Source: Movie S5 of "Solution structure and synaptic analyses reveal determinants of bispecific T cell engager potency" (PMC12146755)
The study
The authors compare four IgG1-based bispecific T cell engagers (TcEs), Formats A to D, that bind CD3ε on T cells and Her2 on tumour cells. The formats were designed with increasing spacing between the two binding sites. The authors study their structure, the cell contacts they form and their effect on tumour cells.

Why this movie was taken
It is part of the cytotoxicity tests. Human BT474 breast cancer cells (high Her2), labelled with CFSE (magenta), are cocultured with primary activated human CD8+ T cells (no label mentioned) at 5 T cells per cancer cell. Fluorescent Annexin V (cyan) is used to monitor cell death. Columns: Formats A, B, C and D at 50 pM, and Ctrl (presumably no TcE). Rows: merge, Annexin V, CFSE. The printed clock runs from 0.0 to 11.5 h over 24 frames, about 0.5 h apart. Scale bar 500 µm.

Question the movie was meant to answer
How do the Annexin V and CFSE signals change over time in the coculture with each TcE format and in the control?

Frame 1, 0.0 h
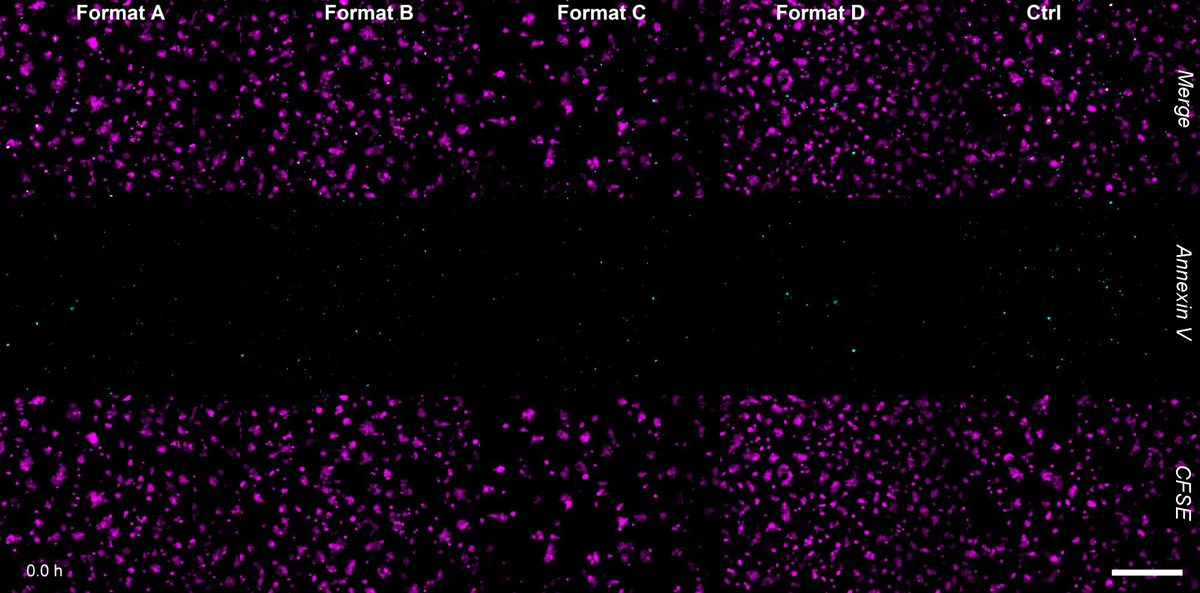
BT474 breast cancer cells, which carry abundant Her2, share these wells with five times as many activated CD8+ T cells, unlabelled and so unseen. A CD8+ T cell normally kills when its receptor recognises peptide on MHC; a TcE bypasses that by tying CD3ε to Her2, forcing a synapse into which the T cell can release perforin and granzymes. Granzymes activate caspases, the dying cell exposes phosphatidylserine, and Annexin V binds it. CFSE, coupled to proteins inside the tumour cells, stays while their membranes hold and is lost as they leak or fragment. The experiment asks how binding-site spacing, from Format A to D, changes this killing at 50 pM, a dose probably low enough to separate the formats.

At 0.0 h the tumour cells are largely intact: they retain bright CFSE as single cells and clumps up to about 100 µm, the epithelial habit of BT474. Annexin V marks only 20 to 40 small spots per field, most in control, so this is background death rather than TcE killing. In A and control most of these spots sit on CFSE, so a few tumour cells were probably already dying; the others may be debris or T cells. Tumour cells are sparser with Format C and denser with Format D, so each well is best compared with its own start.

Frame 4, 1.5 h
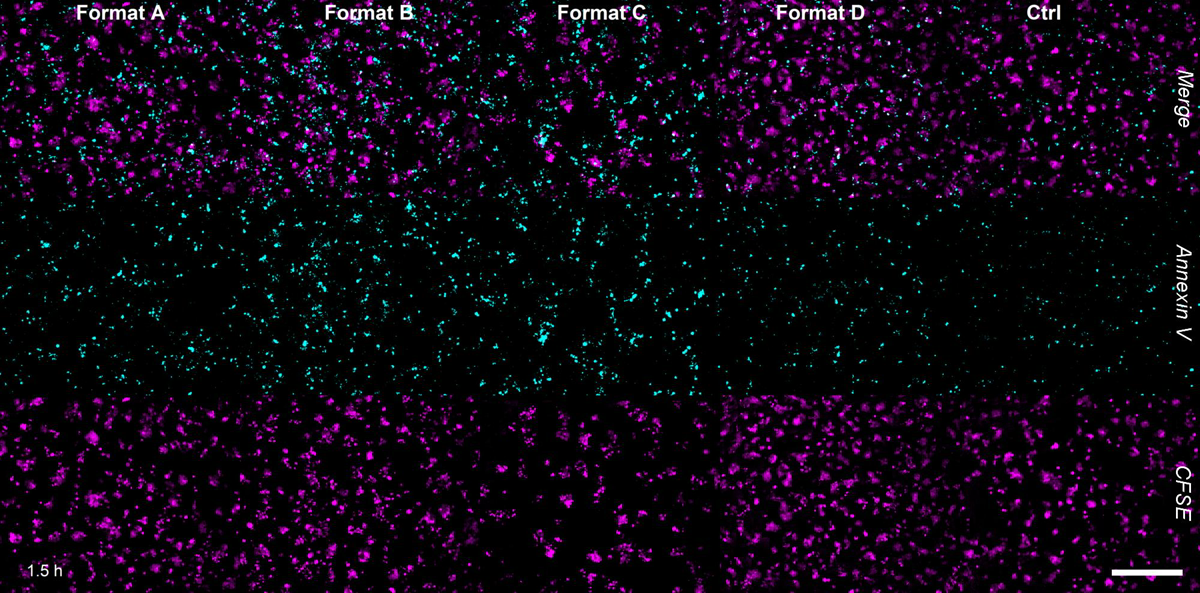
Killing is under way in Formats A to C by 1.0 h. Little changes up to 0.5 h; then Annexin V jumps about ninefold in A and fifteenfold in B and C, and rises more slowly to 1.5 h. Control also triples, and the field shifts in several wells at the same moment, so the plate was probably disturbed, perhaps to add cells or reagents. Clock zero may therefore not be the start of contact. Armed CD8+ T cells could still act this fast: lags from contact to death run from minutes for leukocyte targets to about two hours for adherent ones (PMC8410835).

Annexin V is strongest in B and C, clear in A, and weak in D. It looks as if it lies beside the tumour cells in A to C, but there its image is displaced from CFSE by a constant 45 to 135 µm; allowing for that, about two-thirds or more lies on tumour cells in all four TcE wells, D included. Control's lies on them little more than chance predicts, so even D's weak signal already includes TcE killing. Tumour clumps come apart fastest in C, then B and A, into pieces often near the size of one rounded cell. D's clumps remain mostly intact, so its killing is slower at this dose; wider spacing may be the reason.

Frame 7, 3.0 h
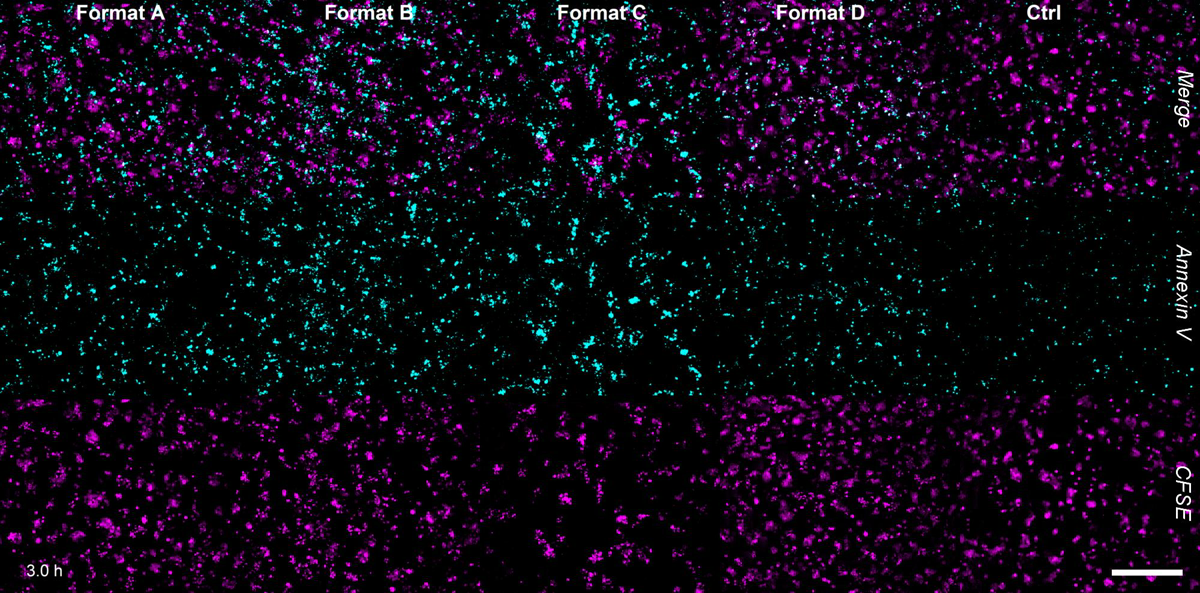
Killing continues in all four TcE wells and D now pulls clearly away from control: its Annexin V rises by about 70% since 1.5 h, while control's gains only about a quarter. That near-flat control makes the continuing rise TcE-dependent and fits its first step being mostly a one-off.

B and C gain equally fast, A more slowly, and D slowest. What differs between B and C is the form of death. In C, Annexin V spots enlarge and merge into compact patches, some appearing by 2.0 h and persisting, while the CFSE clumps at the same sites shrink; 24 patches wider than about 50 µm stand in C, against 10 in B and one or two in A and D. Neighbouring tumour cells in a clump are probably dying one after another, attacked by several T cells or by one that detaches and kills again, although dead cells sticking together could add to the patches. In B, death is more scattered as clumps come apart into grains about the size of single rounded cells, and CFSE there has begun to dim.

D's deaths remain small and scattered, and most tumour clumps are still whole. Its weak signal at 1.5 h therefore reflects slower killing rather than a failure to kill, perhaps because fewer synapses form or each delivers less granule content.

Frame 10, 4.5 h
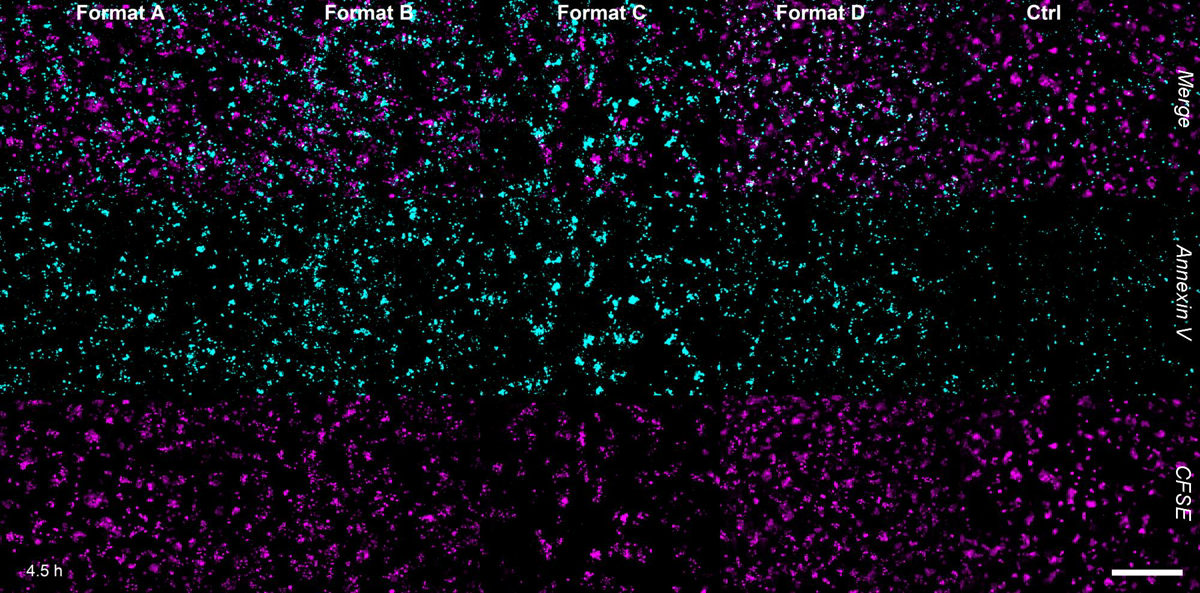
Killing continues without a new burst in all four TcE wells, as Annexin V climbs from frame to frame while control gains little and its tumour clumps stay compact. A, C and D now add it at about the same pace and B slightly less, so D is no longer the slowest to gain although its total is still the lowest. T cells are therefore still finding or re-engaging targets hours after the first hits. Serial killing would explain this, and so would sublethal hits that add up until a tumour cell dies, as described for solid tumour cells (PMC8410835); individual T cells cannot be followed.

In C, Annexin V patches thicken and most remaining CFSE-positive pieces now carry Annexin V, once the displacement between the two images is allowed for. Death has thus spread through most of these groups, although many of their cells still hold dye. A and B gain more scattered Annexin V as their clumps come apart.

D shows more tumour cells carrying both signals, and its clumps are loosening too. Carrying both is the usual early state in every TcE well, so D's killing looks like the same process running later.

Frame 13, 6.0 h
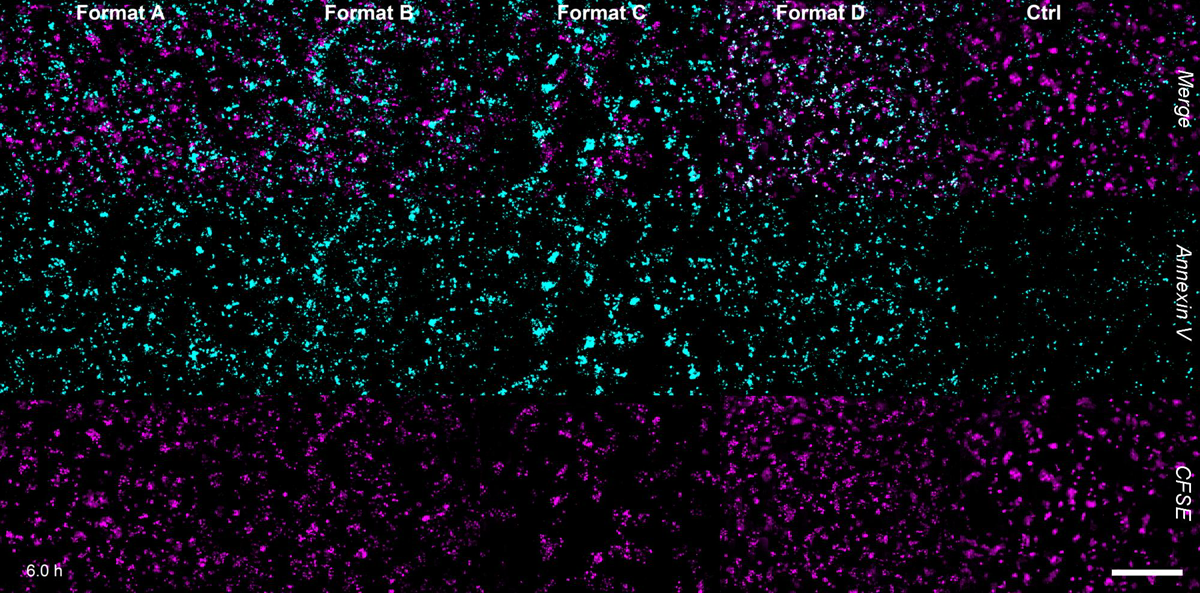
Killing has shifted its balance: Formats A and D now gain dying cells fastest, while B and C are slowing. D's Annexin V rises by about 40% since 4.5 h and A's by about 30%, against 10 to 15% in B and C. A and D share the later timing, so the formats do not divide simply into three fast and one slow. In D, more tumour cells carry Annexin V as their clumps separate into grains. Its T cells are therefore still converting live targets, as expected if spacing lowers the rate of productive hits more than the final capacity to kill.

In C, the large Annexin V patches stay in place and grow little, probably because the easily reached targets are already dead and nothing clears the corpses. About nine in ten of its CFSE-positive pieces already carry Annexin V when the two images are aligned, against about seven in ten in the other TcE wells. Its CFSE is fading too, and B's has faded most.

The grains, mostly 15 to 20 µm across, are about the size of single shrunken tumour cells, so clumps are probably losing their junctions and dissolving into rounded dying cells. Control tumour clumps remain compact, so this still depends on the TcE.

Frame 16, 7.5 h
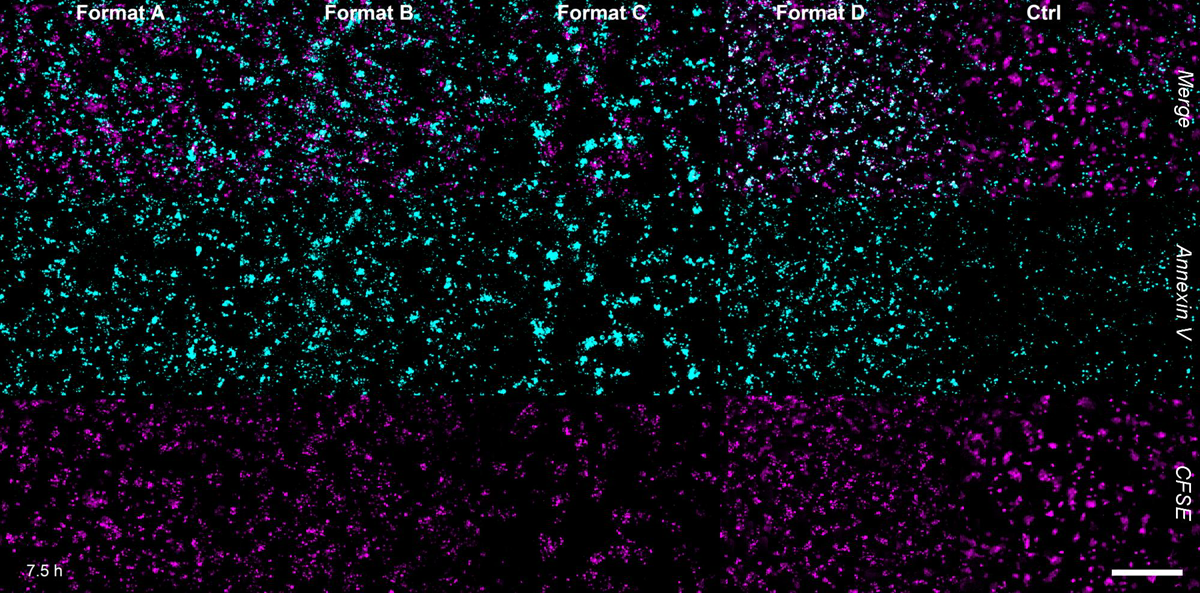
The dying tumour cells in the TcE wells are coming apart and losing dye, while new death adds more slowly. CFSE-positive area falls by about a tenth in each TcE well since 6.0 h, C included, and B has lost most overall, whereas control's stays level in compact clumps. A dip at 7.0 h affects every well and recovers in control, so it is an imaging change. The steady control argues against bleaching as the main cause and fits dye loss from dead cells. With no phagocytes added to clear them, apoptotic cells probably progress to secondary necrosis, in which membranes fail and labelled protein leaks out.

Annexin V still rises, most in D and then A, less in B, least in C. D's gain still lies mostly on CFSE-positive cells as its own CFSE fades, so its targets follow the same course as those in the other wells, only later. Many fine spots in A and B are near the resolution limit and could be single tumour cells, T cells or fragments, so spot number no longer tracks killed tumour cells closely.

Control is now gaining Annexin V about twice as fast as in the previous interval. Its spots are small and mostly away from tumour clumps, so this background is probably dying or activated T cells more than dying tumour cells.

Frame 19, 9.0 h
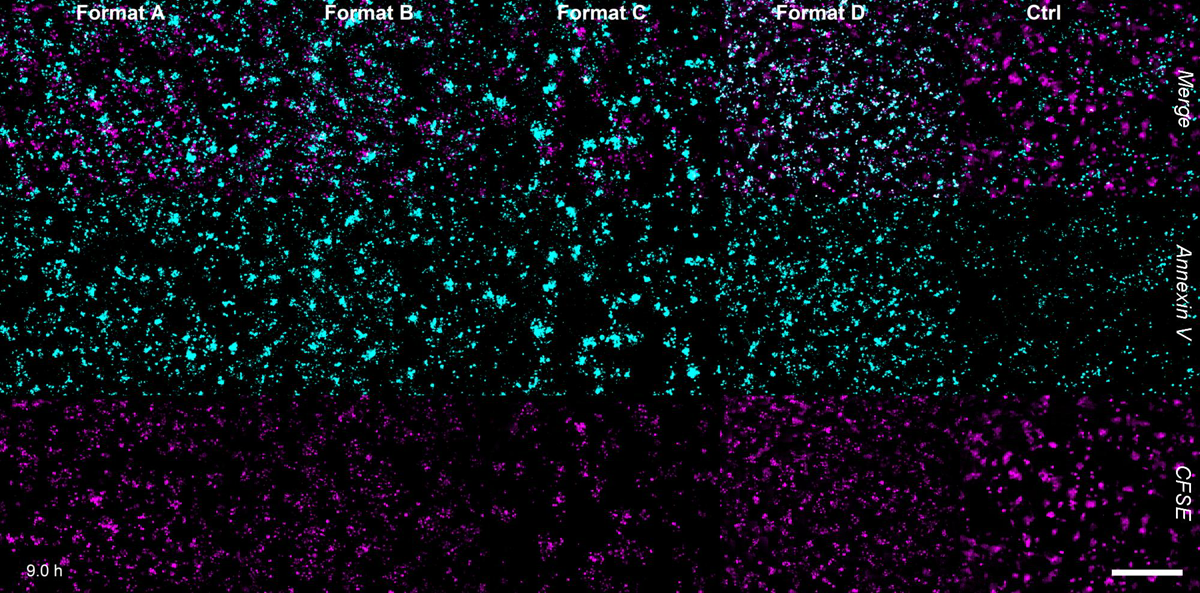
Killing is near its plateau in Formats B and C, whereas D and, somewhat more slowly, A are still gaining dying cells. D adds a little Annexin V each half hour, mostly on tumour cells that already look grainy, while its CFSE fades further. D's T cells are probably still making new hits, although earlier victims exposing more phosphatidylserine as they break up would look similar.

New death has not stopped in B either. A loose CFSE-positive group there carried little Annexin V up to 7.5 h; at 8.0 h it pulls together, its CFSE brightens, and Annexin V appears along it, then spreads over the whole group by 9.0 h. Allowing for the displacement between the two images, these are the same cells, so a late target is dying in place and contracting as it does so. Its CFSE persists, as expected when phosphatidylserine is exposed before the membrane leaks.

C's large patches mostly hold their positions and size, as expected for uncleared corpses with few accessible targets left. Control goes on gaining small Annexin V spots at the pace of the last interval, but its tumour clumps stay bright and compact, so this background death does not break them up.

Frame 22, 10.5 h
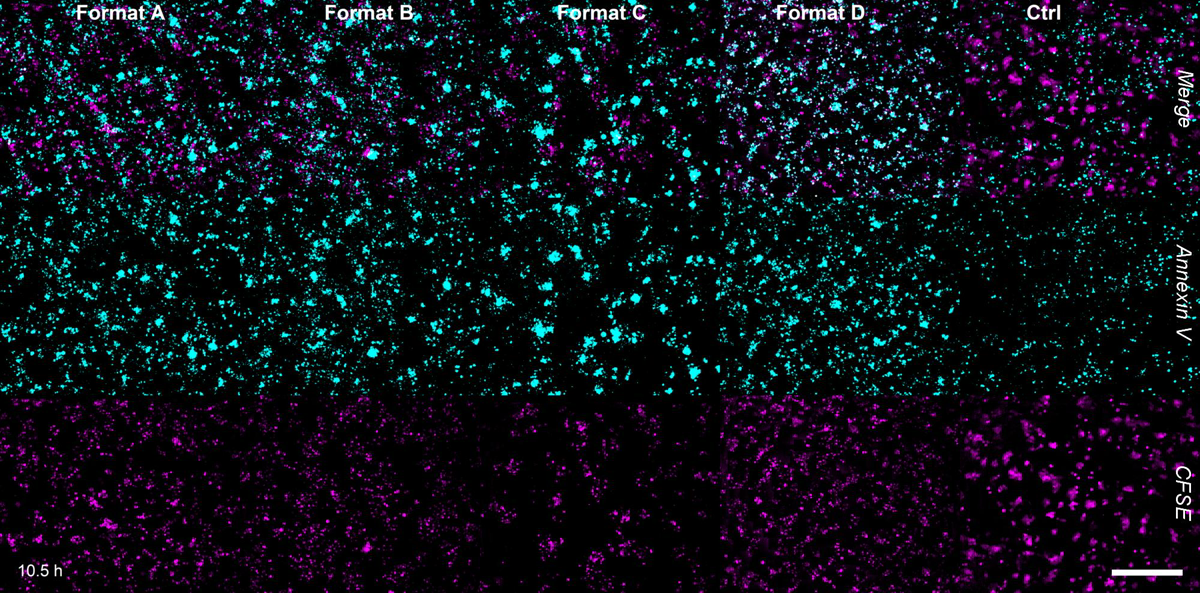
Killing in Formats B and C has nearly levelled off and is slowing in A, while some dead material is still being drawn together. In C, two Annexin V patches that had stood side by side for hours join at 9.5 h and become one rounder mass by 10.0 h; in B, the late-dying group contracts into a ball by 10.5 h together with its CFSE. I described C's large patches as static, uncleared corpses, and most still are, since patches across the well have not become rounder overall. The few that gather need a force: living T cells attached to the debris and to one another are probably pulling it together, although contraction of the dying cells themselves or passive sticking could contribute.

D's tumour cells are still progressing: Annexin V gathers into somewhat larger clusters, mostly on CFSE, while CFSE keeps fading. Some of that apparent gain may therefore be clustering rather than new death. CFSE also keeps fading in A and B, in keeping with continued leakage and fragmentation.

Control's tumour clumps remain bright and compact although Annexin V spots around them keep increasing, so neither T cells nor time alone produces this breakdown.

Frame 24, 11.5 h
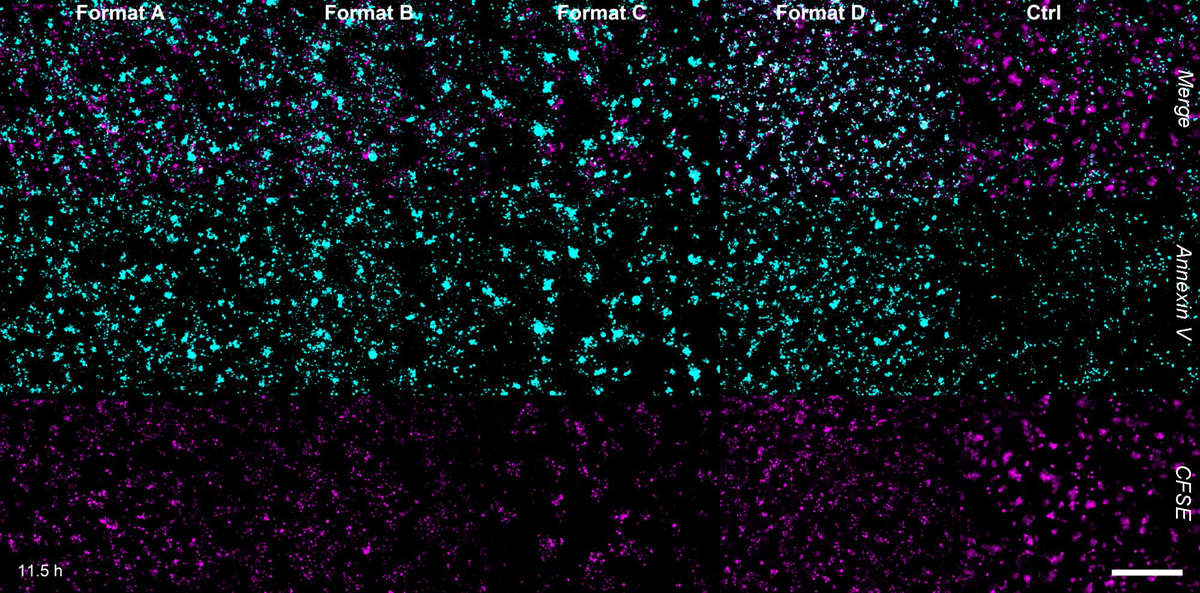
The system has nearly reached its end state, with tumour clumps largely broken up in all four TcE wells and little new death over this last hour. Annexin V changes by only a few percent in every TcE well, and one C patch becomes a smooth ball, so gathering of dead material continues weakly. D's slower killing is thus levelling off too. Most remaining CFSE-positive grains carry Annexin V, and only about a third to a half of the starting CFSE-positive area is left. Control's tumour cells still form bright clumps; its Annexin V has reached roughly two-fifths to half of the TcE level, but as small spots mostly off the tumour cells.

Over the whole movie, the formats differ more in pace than in whether they kill: Annexin V reaches half its final level at about 2.3 h in B and C, 4.2 h in A and 5.0 h in D. Membrane-proximal binding favours killing by other bispecifics, including CD3×HER2 ones (PMC11322607), so a wider gap slowing D is plausible, but A's lateness means spacing alone does not order the formats here. Synapses are not visible and starting density differs. The plateau probably reflects few remaining targets, but Annexin V is cumulative and the brightest parts of its clusters saturate, so late deaths within them could be missed.

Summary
Each TcE ties CD3ε on activated CD8+ T cells to Her2 on BT474 cells, so T cells can attack tumour cells without recognising a peptide. Killing presumably follows from perforin and granzymes, although T cells and synapses are not visible here. At 0.0 h tumour cells hold bright CFSE and Annexin V is sparse everywhere. Between 0.5 and 1.0 h Annexin V jumps, most in B and C, then A, then D; control rises too and the field shifts, so the plate was probably disturbed and clock zero may not be the start of contact. D separates clearly from control by 3.0 h. Tumour clumps dissolve into grains about the size of single rounded cells, and CFSE falls in all four TcE wells, earliest and most in B and clearly in all by 7.5 h. At a given site CFSE holds until Annexin V appears and then roughly halves over five hours, alike in all formats, as expected when apoptotic cells later leak. B and C slow from about 4.5 to 6.0 h, A and D gain until about 10.5 h. Control gains Annexin V mostly off its tumour cells, whose clumps stay bright and compact at 11.5 h, so the breakdown depends on the TcE.

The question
With every TcE, Annexin V rises strongly on the tumour cells while CFSE breaks into small pieces and falls to about a third to a half of its starting area. In control, Annexin V rises to roughly two-fifths to half of the TcE level, faster after 6.0 h, as small spots, and CFSE area stays near its start. Annexin V reaches half its final level at about 2.3 h in B and C, 4.2 h in A and 5.0 h in D. The movie answers clearly for TcE versus control, and shows B and C faster than A and D. C forms the largest patches and the most Annexin V per starting tumour area, but it is also the sparsest well and D the densest, with one field per condition, so potency and spacing cannot be read off directly. D is also the weakest TcE on MCF-7 cells in the companion Movie S6, where densities are closer, which supports a real effect of the format.

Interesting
1. Annexin V seems to lie beside the tumour cells in A to C and on them in D, but this is an image displacement of about 85, 45 and 135 µm in A, B and C and none in D. Corrected, about 65 to 80% lies on CFSE in all four at 1.0 to 6.0 h, so D's victims do not die differently, only later. High confidence; realigning the original images would confirm it.

2. Some dead tumour material contracts: a late-dying group in B pulls together at 8.0 h as it turns Annexin V-positive and is a ball by 10.5 h, and two patches in C join by 10.0 h. Live T cells may be pulling, perhaps bridged by TcE, or dying cells may contract. Moderate confidence in these cases, low in their cause; patches in general do not become rounder. Label the T cells and, after killing, block actin or remove T cells.

3. Control's Annexin V overlaps tumour cells little more than chance, so much of it is probably T cells. CD8+ T cells can expose phosphatidylserine without dying when their receptor is triggered (PMC8599986), which CD3 engagement by a TcE should do, so TcE wells may contain such signal too, inflating apparent tumour killing. Moderate confidence for control, low for TcE wells, where most Annexin V lies on tumour cells; label T cells, add a tumour-restricted caspase reporter, and include T cells alone with and without TcE.

